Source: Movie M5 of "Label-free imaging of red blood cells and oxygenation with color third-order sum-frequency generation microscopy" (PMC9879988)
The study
The authors overlap two femtosecond infrared beams (1045 and 1300 nm) to produce third-harmonic (THG) and sum-frequency (TSFG) signals at 373, 401 and 433 nm at once, around the Soret absorption band of hemoglobin, and test this as a label-free way to image red blood cells (RBCs).

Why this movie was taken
It belongs to a tiled 3D dataset, about 100 µm thick, of an anaesthetised 3 dpf wild-type zebrafish embryo with melanin pigmentation chemically prevented. No dye or fluorescent protein is used. Left (grey): 433 nm THG signal, which arises at interfaces and optical heterogeneities as well as from hemoglobin. Right (red): the RBC channel, computed from the simultaneously acquired wavelengths. Printed labels mark Mauthner's axons, notochord, dorsal aorta and posterior cardinal vein. Scale bar 40 µm. Successive frames are probably depths through the stack rather than time points, but this is not stated; the depth step is not given, and no clock is printed.

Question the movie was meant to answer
Which structures appear in the 433 nm channel, and which of them appear in the RBC channel?

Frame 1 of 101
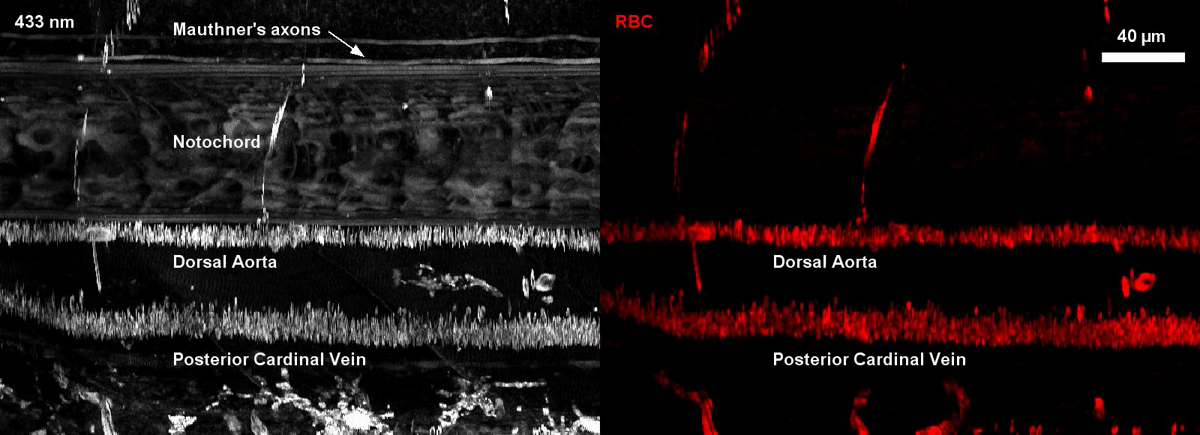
The trunk of this 3 dpf zebrafish embryo is seen from the side, with a closed circulation running beneath its axial skeleton. The Mauthner axons, which drive the fast escape response, run along the spinal cord above the notochord, whose large vacuolated cells stiffen the body. In zebrafish, the dorsal aorta carries blood toward the tail, intersegmental vessels feed and drain the trunk, and the posterior cardinal vein returns blood toward the heart. The experiment asks whether hemoglobin's Soret-band response can separate red cells from everything else that generates 433 nm signal.

Here it largely does. The axons and the notochord's cellular mesh stand out at 433 nm but are nearly absent from the RBC channel, while the aorta and vein are packed with RBC signal. Their combed texture probably reflects cells moving during the scan, so blood was likely flowing. Thin RBC-positive tracks crossing the notochord level are probably intersegmental vessels beside it, suggesting the image combines several depths. Between the great vessels, a ring-shaped cell is sharply resolved, so it is probably slow or stationary; its dark centre fits the hemoglobin-poor nucleus of a fish erythrocyte. The irregular bright body beside it lacks RBC signal, so it is not blood. Below the vein, bright tissue is mostly RBC-negative, with scattered RBC-positive segments that may be smaller vessels.

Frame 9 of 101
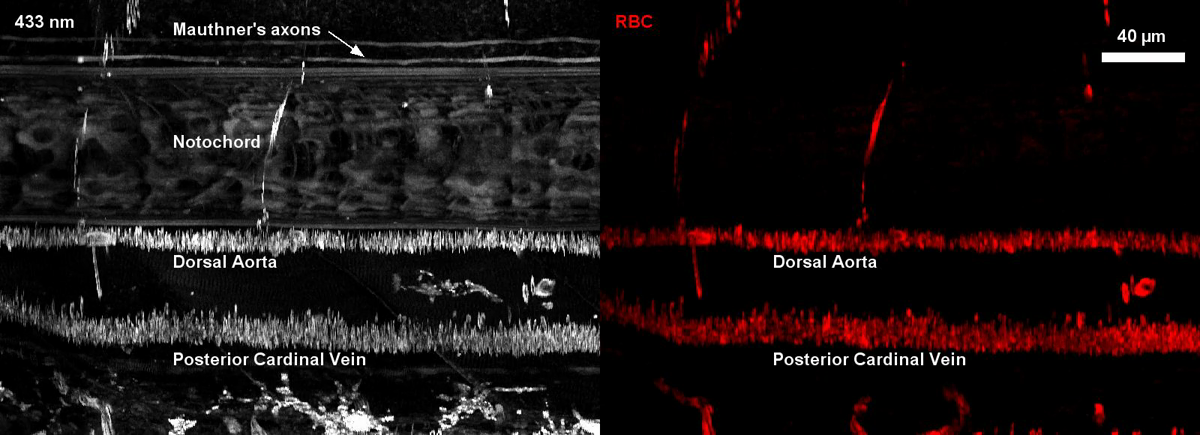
The circulation shows no biological change here: the same red cells reappear in every frame. Flowing blood would bring new cells into the aorta and vein, and a new depth would cut through different ones. Instead, the individual RBC-positive projections along both vessels persist, as do the ring-shaped cell and its narrow neighbour. The great vessels and that cell shift slightly against the Mauthner axons, while the notochord's overlapping cell outlines rearrange subtly. This suggests one recorded volume projected from a slowly tilting viewpoint, rather than successive depths or times as first assumed.

That supports the earlier idea that intersegmental vessels lie beside the notochord and are superimposed on it. It also means the persistence of the ring-shaped cell does not show that it was stationary; only its sharp outline suggests that it moved little while being scanned. The separation holds: axons and notochord remain nearly absent from the RBC channel, while hemoglobin-rich vessels stay strong.

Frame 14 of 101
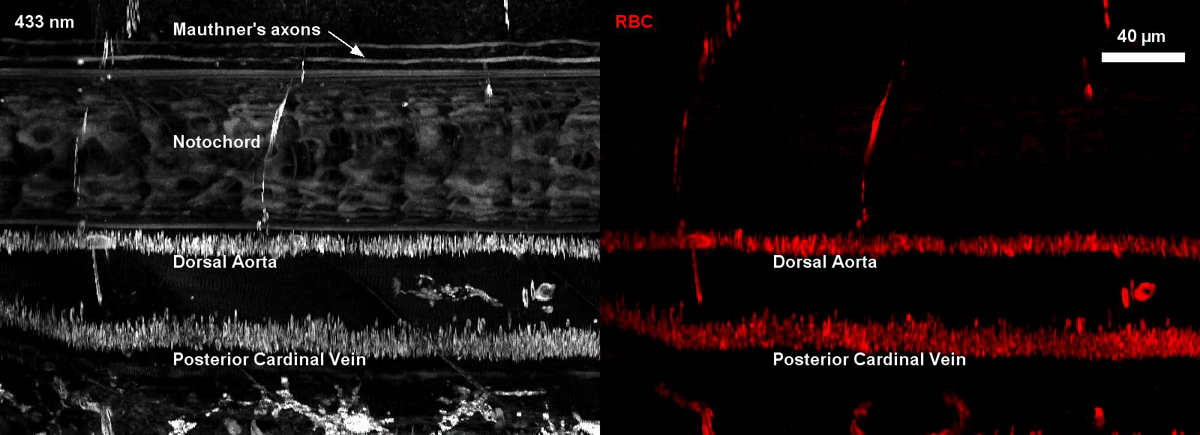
The circulation again shows no biological change. The same erythrocytes stay in place, and the aorta, vein and ring-shaped cell drift together slightly away from the notochord while its overlapping cell outlines slide past one another. This fits the tilting view of one recorded volume, so the frames cannot report flow or its speed.

The segmental vessels suggest two kinds of connection. One RBC-positive track beside the notochord ends close to the aorta, as expected for an intersegmental artery. Another lines up with a segment that passes the aorta and extends toward the posterior cardinal vein, so it is probably an intersegmental vein; gaps along it leave that connection unproven, and flow direction is not visible. The narrow cell beside the ring-shaped one may be another flattened, elliptical erythrocyte seen edge-on, or one smeared by passing during the scan. The irregular body nearby and the notochord still lack appreciable RBC signal, so hemoglobin remains the distinguishing feature.

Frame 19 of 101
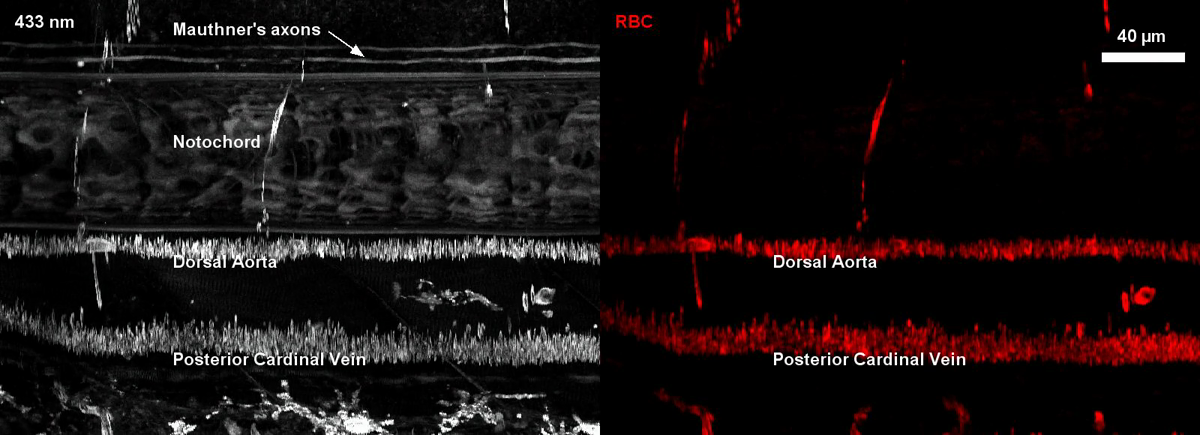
The circulation shows no biological change: the same erythrocytes and vessel segments persist, so there is still no readout of flow. The changing view does add depth information about the escape circuit. The two Mauthner axons draw slightly closer together while each remains a continuous, smooth fibre. Two axons at the same depth would not shift against each other like this, so they probably lie at different depths. That fits known anatomy, in which each Mauthner cell sends its axon across the midline and down the opposite side of the spinal cord, making a left-right pair.

The axons' strong 433 nm signal probably comes from their lipid-rich membranes, including any myelin already formed. They still give almost no RBC signal, as expected for tissue without hemoglobin. Strong third-harmonic contrast alone is therefore not enough to place a structure in the RBC channel.

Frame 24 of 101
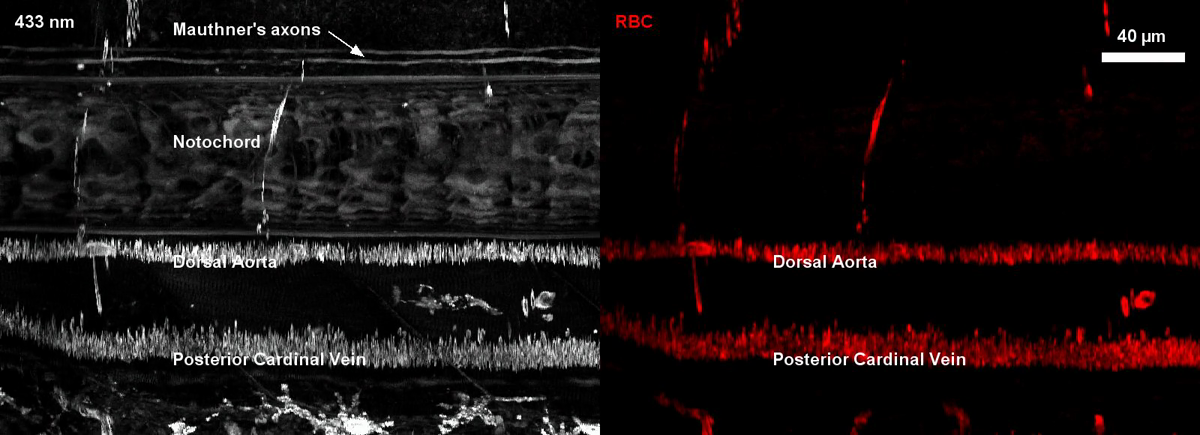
The circulation still shows no biological change: the ring-shaped erythrocyte, its narrow neighbours and the individual projections along the vein all persist, so flow remains unreadable.

The continued tilt does refine the vessel map. The aorta, vein and ring-shaped cell drift a little further from the notochord, while the RBC-positive tracks beside the notochord barely move. The gap between the presumed intersegmental artery and the aorta therefore widens slightly, so the visible end of that track probably lies at a different depth from the aorta. A connection may still exist, because this channel marks hemoglobin rather than vessel wall, and a stretch without red cells would be invisible. The segment running from the aorta toward the vein drifts with those vessels rather than with the track above it. A single intersegmental vein running obliquely in depth could explain this, but so could two separate vessels, making my earlier identification less secure.

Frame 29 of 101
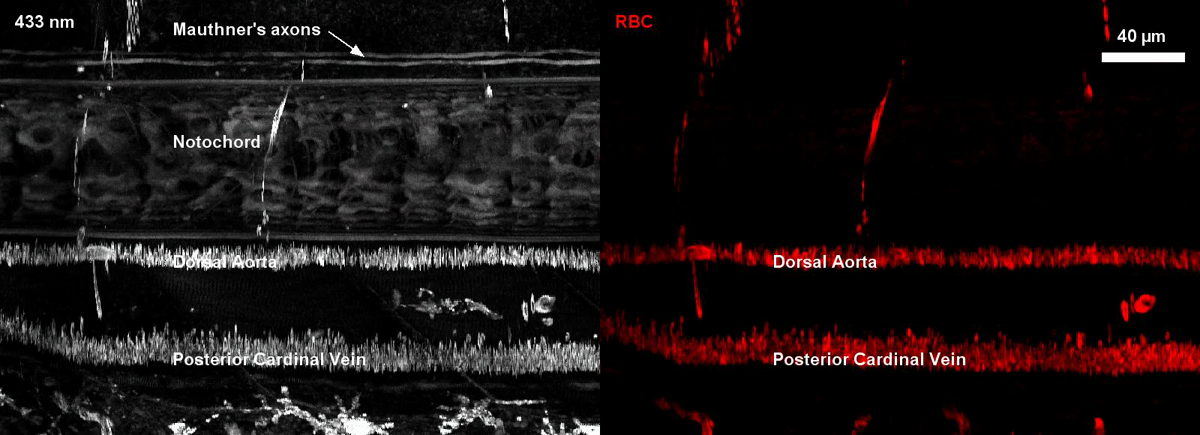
The circulation shows no biological change: the ring-shaped erythrocyte, its narrow neighbours and the individual red-cell marks along the vein's upper edge all persist. The Mauthner axons draw a little closer and the great vessels shift slightly further from the notochord, which again fits a tilting view of one recorded volume and a left-right axon pair at different depths.

The persistent texture still says something about how the blood behaved during acquisition. In both great vessels, red cells appear as narrow marks across the vessel, as expected if each cell swept quickly past the scanning line. The ring-shaped cell keeps a full outline and dark centre, so it probably moved much less. Its thinnest neighbours share the vessels' streaked orientation, making brief passage during the scan plausible, although edge-on cells remain possible. Hemoglobin-free axons and notochord still contribute almost nothing to the RBC channel.

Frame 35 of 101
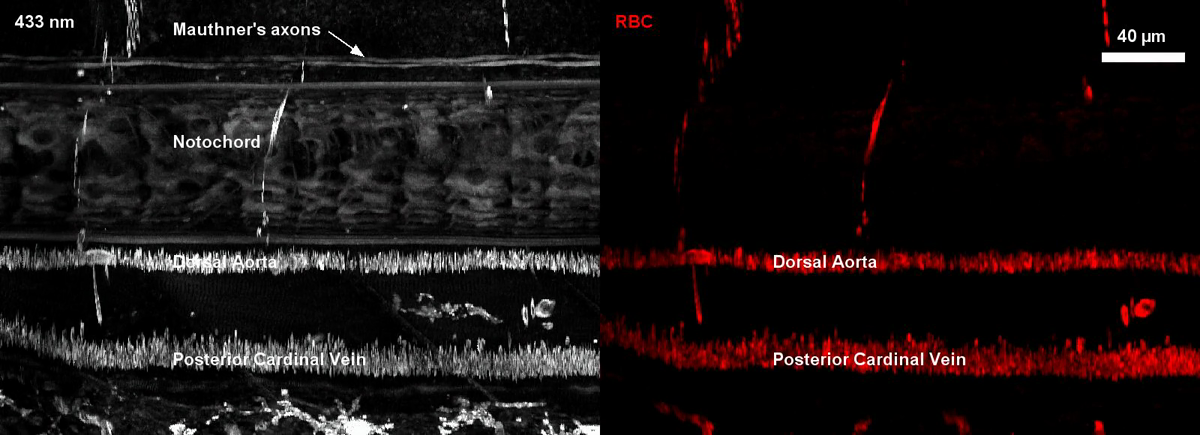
The circulation shows no biological change: the same red-cell marks along the aorta and vein, the ring-shaped erythrocyte and its narrow neighbours all persist, while the great vessels drift slightly further from the axons. This again fits a changing view of one volume.

The clearest new information concerns the escape circuit. The two Mauthner axons touch over a short stretch but are still mostly two lines, about 3 µm apart by the scale bar compared with about 10 µm in the first frame. That is expected for a left-right pair at similar heights in the spinal cord when the view approaches a true side view. They have not moved within the cord.

The notochord's continuous bright borders also remain, with very little RBC signal. They probably mark its sheath, a collagen-rich layer that in zebrafish resists pressure from the vacuolated cells and so stiffens the body. Their 433 nm contrast probably comes from the boundary between sheath and neighbouring tissue, whereas the adjacent vessel segments also carry hemoglobin and therefore appear in both channels.

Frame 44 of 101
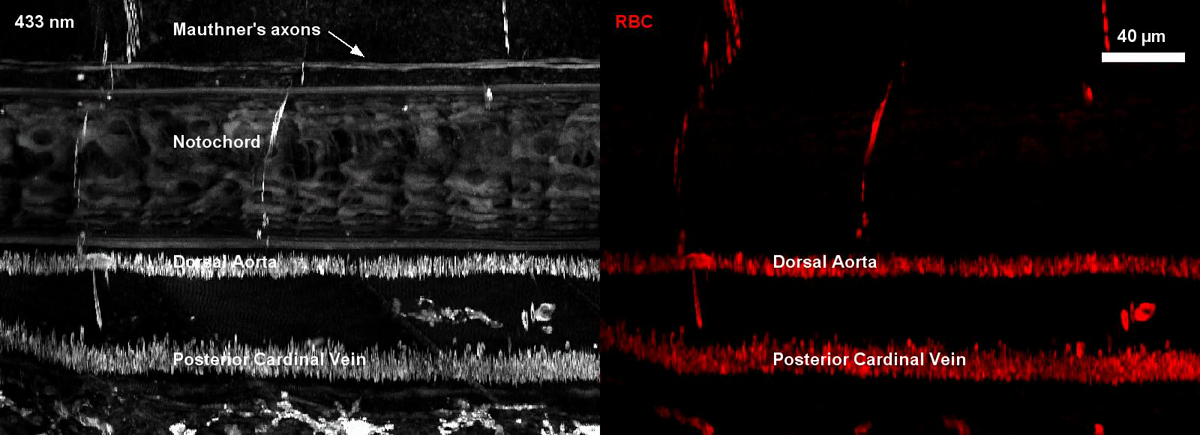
The circulation shows no biological change: the ring-shaped erythrocyte, its narrow neighbours and the red-cell marks along the vein's upper edge all persist, while the great vessels shift only slightly away from the notochord. The two Mauthner axons now overlap almost completely, continuing the convergence expected as the view of a left-right pair turns, and still contribute no RBC signal.

The ring-shaped cell keeps its dark centre through this small change of view. If the image is a brightness projection through depth, cytoplasm above or below a small nucleus would tend to hide it, so the nucleus probably spans much of the thickness of a flattened cell seen nearly face-on. Fish erythrocytes are known to be flattened and nucleated.

The notochord carries a very faint trace in the RBC channel. It has no blood vessels inside it, so this is probably residual non-hemoglobin signal left by the channel calculation, far weaker than that from the vessels.

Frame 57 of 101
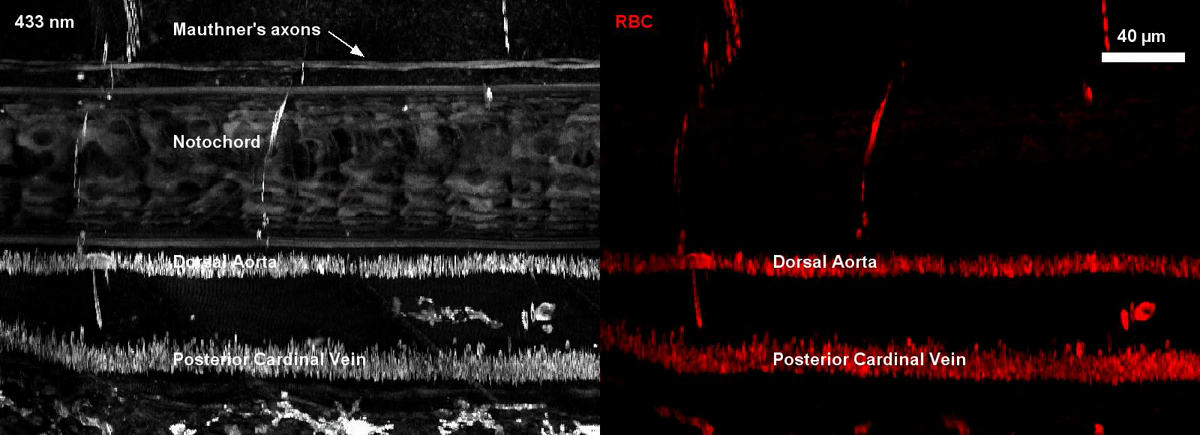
The circulation shows no biological change, and the changing view has passed its turning point. The great vessels reach their greatest shift from the notochord at about frame 51 and by frame 57 have just begun to move back, by less than 1 µm. The two Mauthner axons stay superimposed along most of their length, and the ring-shaped erythrocyte, its narrow neighbours and the marks along the vein's upper edge look the same at both ends of the interval. A view that slows, stops and turns back fits a rocking volume, in which no tissue has moved.

With the view nearly still, the aorta and vein can be compared. Both are rich in hemoglobin, but the vein's RBC band is broader, about 10-14 µm against 5-8 µm, and strengthens toward the end nearer the ring-shaped cell. More red cells stacked through depth, or less signal lost in overlying tissue, could explain that gradient. It should not be read as a difference in oxygenation, since this channel is used here only to locate red cells.

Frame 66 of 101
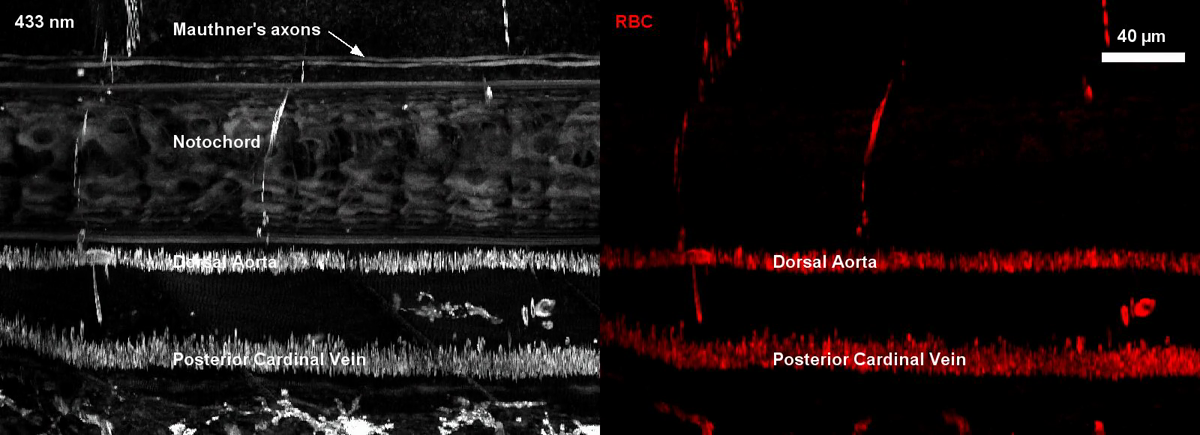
The circulation shows no biological change, but the view is now clearly swinging back. The two Mauthner axons, superimposed before, separate again into distinct fibres while the aorta, vein and ring-shaped erythrocyte shift slightly back toward the notochord. This supports a rocking view of one volume and a left-right axon pair that only appeared to merge. The gap between the presumed intersegmental artery and the aorta also narrows, so its earlier widening reflected depth rather than loss of a connection.

The irregular, branching body between the great vessels keeps its strong 433 nm signal without appreciable RBC signal. It could be a pigment cell, such as an iridophore: blocking melanin leaves the guanine crystals of those cells intact, and crystals would generate strong third-harmonic signal. Nothing here identifies it directly, and lipid-rich tissue is an alternative, but either would explain bright contrast without hemoglobin.

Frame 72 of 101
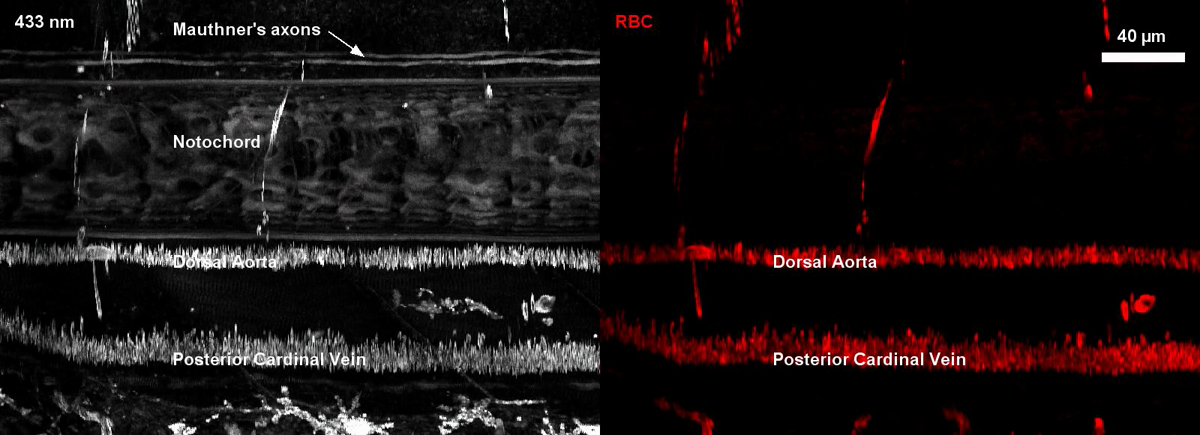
The circulation shows no biological change: the same erythrocytes and the fine red-cell marks along the vein's upper edge persist. The Mauthner axons separate a little further and the great vessels edge toward the notochord, continuing the return swing of the view.

The presumed intersegmental artery shows how blood was distributed in a narrow vessel. Its RBC signal forms one long, tapered stretch followed by small separate marks, unlike the nearly continuous band in the aorta. By the scale bar that stretch is about 35 µm long, roughly two and a half times the length of the ring-shaped erythrocyte, so it is probably several red cells in single file, or one cell drawn out by its motion during the scan. The gaps probably contain plasma, or cells that had moved on before the scan reached them. Because this channel marks hemoglobin, a thin vessel looks broken even where its wall is continuous.

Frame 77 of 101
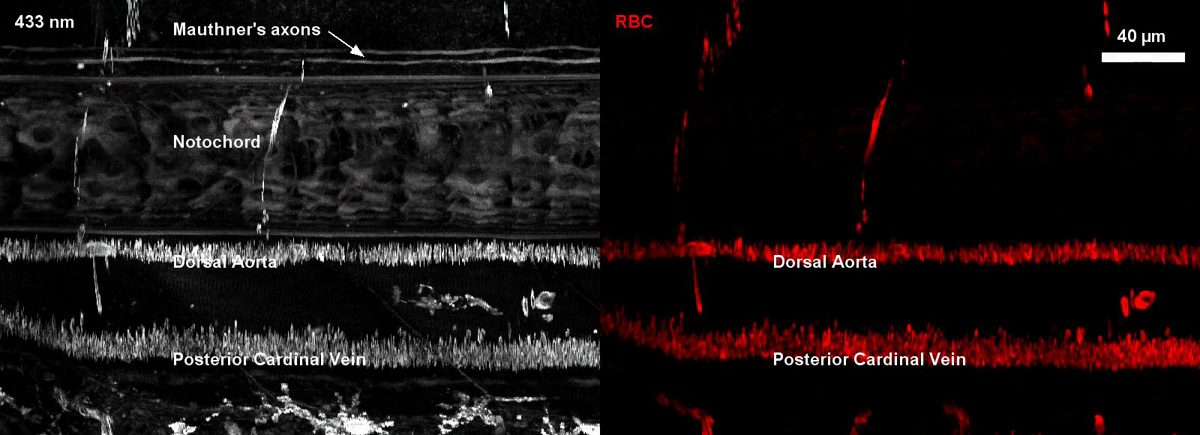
The circulation shows no biological change: the return swing of the view continues, the Mauthner axons separate slightly more, and the same erythrocytes and red-cell marks persist.

The swing does help place the ring-shaped erythrocyte. It and its narrow neighbours shift toward the notochord by about as much as the aorta and vein, while the RBC-positive tracks beside the notochord barely move. These cells therefore probably lie at roughly the depth of the great vessels, rather than in a near-side segmental vessel that merely overlaps the gap. Some vessel segments above the spinal cord shift as much as the great vessels do, so they are probably segmental vessels of the far side, and a far-side branch cannot be ruled out for the ring-shaped cell. Its sharp outline suggests much slower movement than in either great vessel, so it and its neighbours may sit in a small, poorly perfused branch, or outside the circulation after leaking from a vessel. No vessel wall is resolved around them, and the RBC channel reports only hemoglobin, so the frames cannot separate these possibilities.

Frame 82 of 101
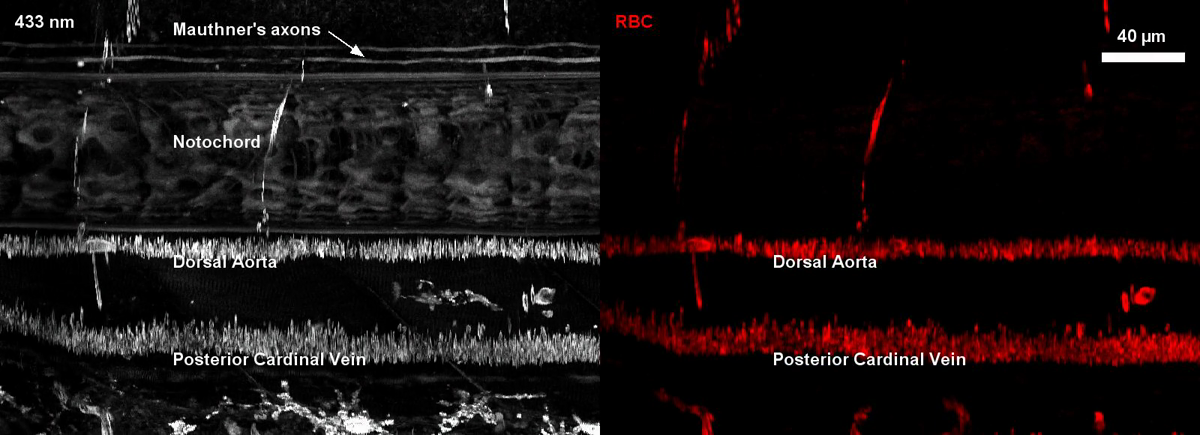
The circulation shows no biological change: the ring-shaped erythrocyte, its narrow neighbours and the marks along the vein's upper edge persist while the view keeps swinging back. The aorta moves close to the notochord's lower border in this view, consistent with its known position just beneath it.

The two Mauthner axons separate a little more, and most of that shift seems to come from the upper one, which moves the same way as the aorta and vein. The lower axon hardly moves, like the segmental vessels beside the notochord. The upper axon is therefore probably closer in depth to the great vessels, and the lower one closer to the segmental vessels. The lower axon is also somewhat brighter at 433 nm, perhaps because less tissue weakens its signal, although fibre size or myelin could differ too. Neither axon gains RBC signal, so greater third-harmonic brightness still does not read as hemoglobin.

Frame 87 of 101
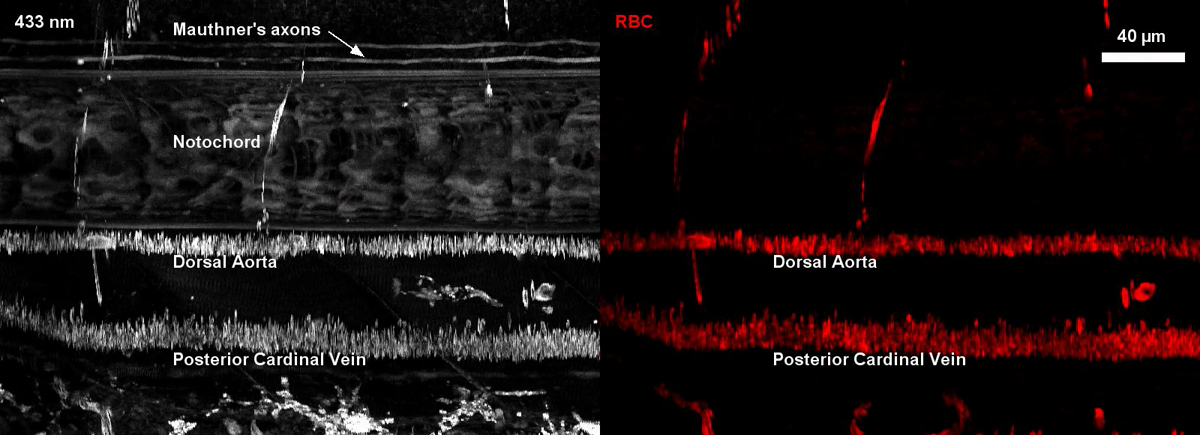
The circulation shows no biological change: the ring-shaped erythrocyte, its narrow neighbours and the marks along the vein's upper edge all persist. The return swing continues slowly and steadily, so the upper Mauthner axon moves further from the almost fixed lower one, and the great vessels edge toward the notochord.

The presumed intersegmental artery now nearly meets the aorta in projection. It would be expected to branch from the aorta, but this near-contact comes from the viewpoint and is not evidence that the two join.

Below the vein, the swing separates two kinds of structure. The clearest RBC-positive segment shifts nearly as much as the vein, so it probably lies at a similar depth. The bright, branching, hemoglobin-free bodies shift only about half as much, so they probably lie nearer the flank facing the viewer and overlap the vessels only in projection. Their branching outline would suit pigment cells, though nothing here identifies them. The RBC channel keeps the likely vessels and rejects these bodies although they are equally bright or brighter at 433 nm.

